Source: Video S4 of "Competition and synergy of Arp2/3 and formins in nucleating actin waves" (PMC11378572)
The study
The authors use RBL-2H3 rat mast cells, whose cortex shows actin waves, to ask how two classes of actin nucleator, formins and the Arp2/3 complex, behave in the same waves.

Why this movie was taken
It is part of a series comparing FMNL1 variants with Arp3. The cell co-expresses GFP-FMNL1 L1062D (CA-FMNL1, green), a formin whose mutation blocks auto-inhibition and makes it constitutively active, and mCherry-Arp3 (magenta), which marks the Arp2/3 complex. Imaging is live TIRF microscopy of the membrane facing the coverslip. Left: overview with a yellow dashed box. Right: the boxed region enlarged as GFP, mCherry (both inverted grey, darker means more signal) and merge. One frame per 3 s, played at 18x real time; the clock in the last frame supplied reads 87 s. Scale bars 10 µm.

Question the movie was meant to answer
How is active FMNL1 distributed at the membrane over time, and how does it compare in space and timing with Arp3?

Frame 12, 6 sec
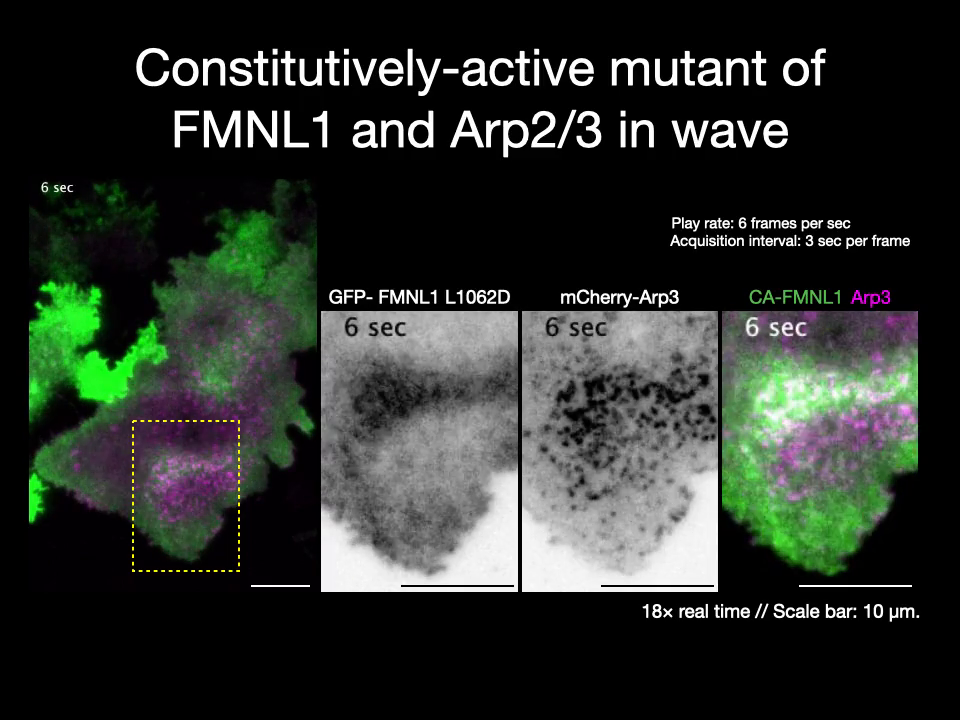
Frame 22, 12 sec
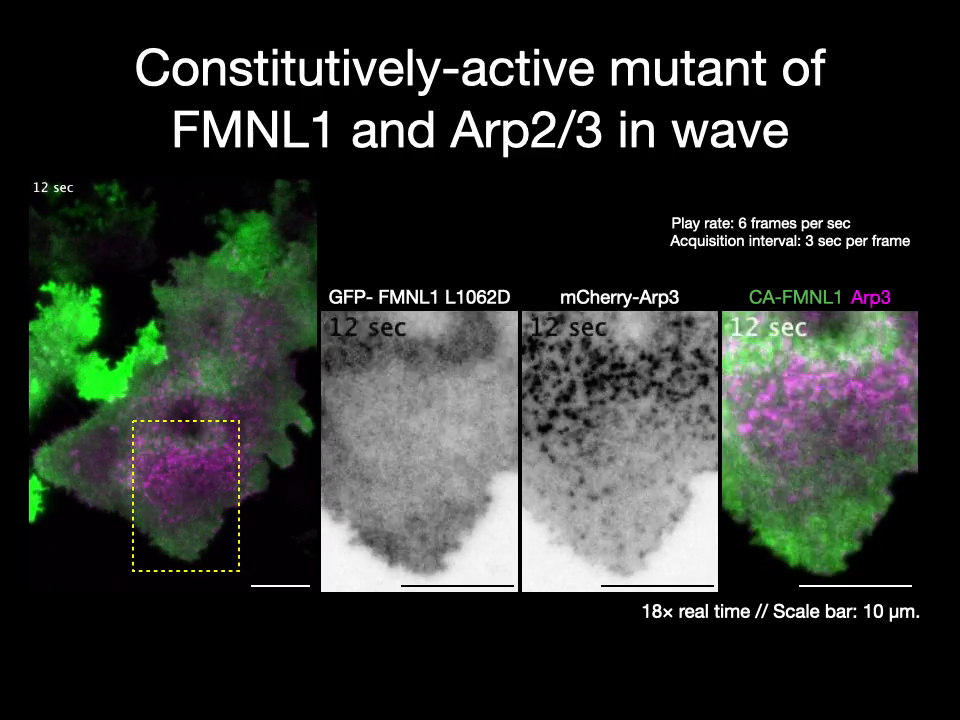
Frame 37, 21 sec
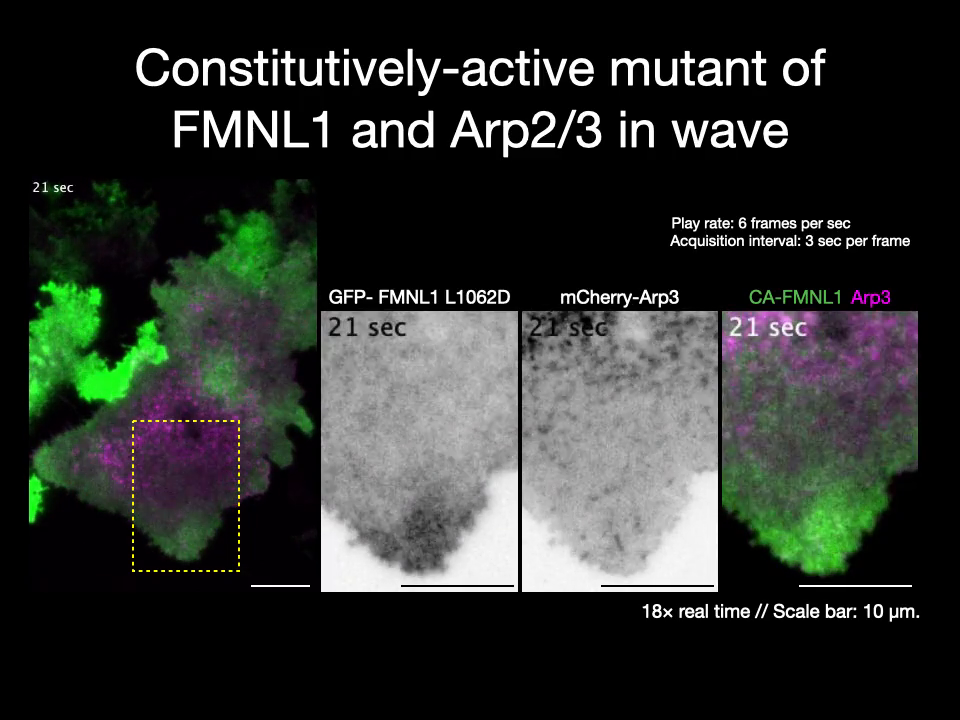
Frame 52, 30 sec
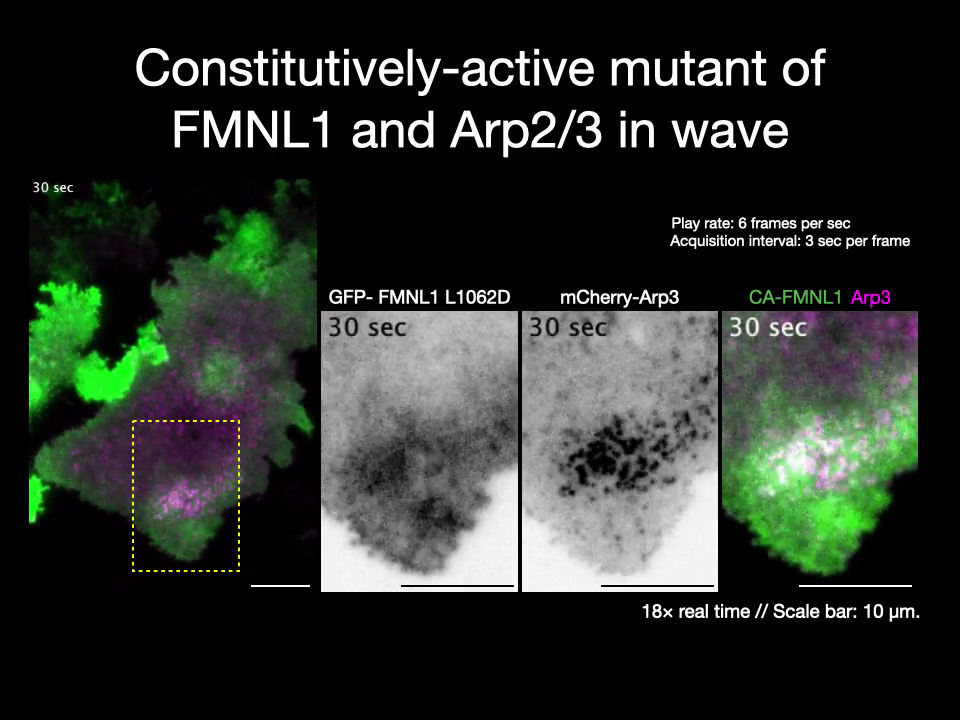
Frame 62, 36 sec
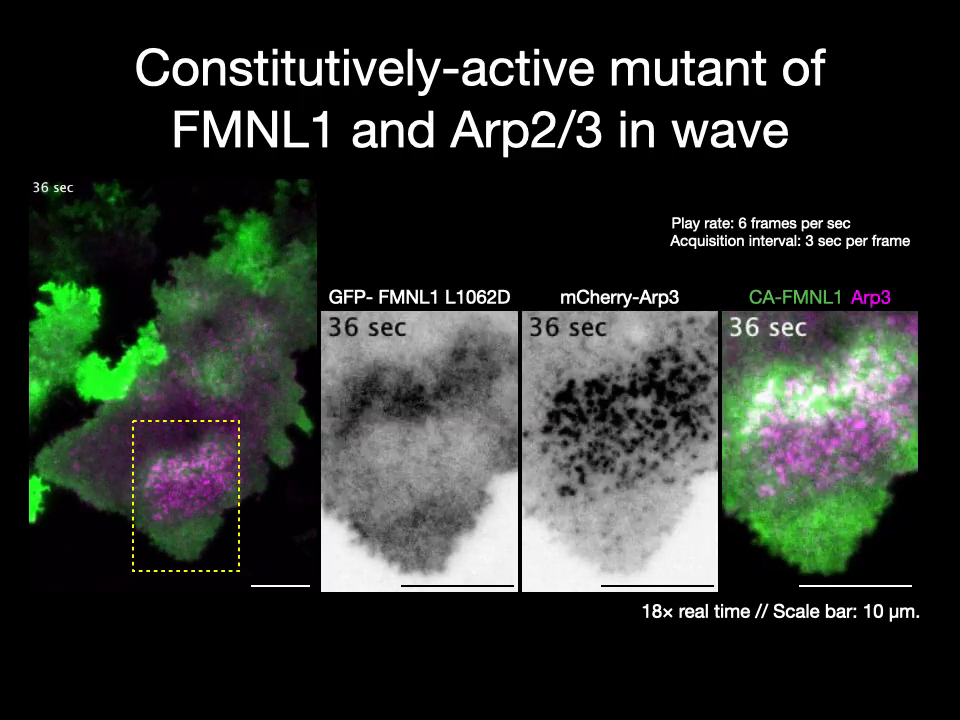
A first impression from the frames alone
The corner FMNL1 pool shrinks to the margin and then re-expands, as if the outer half of each ring turns back and starts the next wave. Seen: when FMNL1 opens into a ring (3, 33, 63 s), one side travels inward. The other side stays in the corner, retreats toward the margin (6-15 s, 36-45 s, 66-75 s), condenses, and spreads inward again (18-24 s, 48-54 s, 81-87 s). FMNL1 never fully clears from the corner. Inference: the notes call the corner a pacemaker, but re-entry fits as well. An outward front could reach the edge, linger while the inner cortex is refractory, and re-enter once that cortex recovers. The cycle length would then depend on corner size and recovery time rather than on an intrinsic clock. An unlocked formin held at the margin could help carry activity over, but this movie has no control for that.

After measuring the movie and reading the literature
Formin ring remnant rarely restarts the wave
In one corner of one mast cell the outer part of each formin ring shrinks to the cell edge, but a trace moving round the edge into the next wave was detected in only 1 of 3 intervals, so the data do not show that the remnant restarts the wave.

The test the idea most needs came out mostly against it: a moving trace linking the edge remnant to the next wave was detected in 1 of 3 intervals (0-33 s, 0.55 um/s, p 0.037 uncorrected), not in the second (p 0.69) or third (p 0.13). Causal tests could not be run.

What is seen is simple. In one corner of one cell, a patch a few micrometres inside the tip brightens in FMNL1 and opens as a ring about every 30 s. One side travels inward. The other shrinks to the edge, where FMNL1 stays high and changes little, and the corner fills again. Near the edge FMNL1 falls about 3 s later and rises 2.5-4 s earlier than at the patch. The outline is stable and the movie is 31 points looped.

A front that bounced off the edge should leave the edge bright while the interior is quiet. Instead edge and patch peak within about 1 s of each other and dim together. In the first interval activity crept sideways round the tip, from the left flank at about 6 s to the right at 30 s, and the oscillation phase winds round a point near the tip in both channels, rarely mimicked by simulated focal patterns. But the winding is missing from GFP in the last third and unstable over 0-60 s, the signal around it is weak, and the test was chosen after seeing the data. The last wave arose 4-5 um inside with no bridge. In a wild-type cell the rim carries sideways traces in both directions, so such motion is not evidence of re-entry by itself.

Wild-type FMNL1 rings also retreat to the edge, in 2 of 3 waves in one movie, so the unlocked mutant is not required. Interpeak intervals do not differ between wild-type and active FMNL1 (Figure 4I).

The simplest reading is a focal source beside an edge with much formin and little Arp3. The source figures already show persistent edge FMNL1 and sparse edge Arp3 (Figures 1F, 2D, 4D, 4F, S1A), and its text gives an inhibitor, Arp2/3 acting through SHIP1. That this explains the remnant is inference. Spirals, edge-stalled fronts and reflection are known in fibroblast ruffles. What remains new is small: a timed account of the remnant and one marginal link. Imaging at 1 s over ten or more cycles, with a membrane marker, would decide it.

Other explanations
1) Intermittent rotational re-entry round the rim (about 20%). For: 1 of 3 intervals, singularity in both channels. Against: 2 of 3 intervals negative; window-dependent; post hoc; uncorrected p.
2) Radial reflection and re-entry, as first written (about 5%). For: 2.5-4 s outward/inward offsets over 3 um. Against: rim and patch peak and dim together.
3) Sustained corner spiral setting the period (about 3%). For: 90-s phase map. Against: 60-90 s and 0-60 s windows.
4) Optical or edge effect on the weak rim signal (about 7%): GFP and mCherry covary at the tip (r 0.50 at lag 0; fine-scale 0-0.2) and no membrane marker was imaged. Edge motion excluded.
An unlocked formin carrying activity over: untested as a cause; not needed for the retreat, which wild type shows.

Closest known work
Nearest opened: PMC4289068 (passages), fibroblast circular dorsal ruffles: spirals, fronts stalled and oscillating near edges, reversal explained by reflection at the cell edge. Same: edge-lingering and edge-turning actin waves. Differs: cell type, dorsal, 5-10 min periods, no formin.
PMC11378572 (source, opened): the persistent edge FMNL1, Arp3-poor edge and Arp2/3-SHIP1 inhibition are already shown there.
PMC13281794 (opened, passages): RBL-2H3 Cdc42 target waves in mitosis with period scaling with cell size; no rim re-entry in passages seen.
PMC10985548 (opened, keywords): nothing on edge re-entry found.
PMC8479871, PMC11079865, PMC2851664: abstract openings only (PIP3 waves guided by curved membrane; waves changing direction).
Left as new: a timed description of the outer remnant in one corner, and one marginal rim-to-wave link.

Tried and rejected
Radial reflection: rejected as main account. Rotational link in every cycle: rejected, 1 of 3. Stable spiral: rejected. Edge drift, repeated frames: rejected. Wild-type whole rim over 120 s: coherent (p 0.007) but with no preferred direction (0.20-0.21 at +2, +5, -5 um/s), showing oblique rim traces both ways, so sideways travel along the rim is ordinary there and does not identify re-entry. Could not be run: 1-s imaging, more cycles, blunt v sharp corners, membrane marker, perturbation of the rim. First attempt at the rim test failed on empty bins; 3 outer bins of 32 have missing values and one of the 19 tested was dropped.

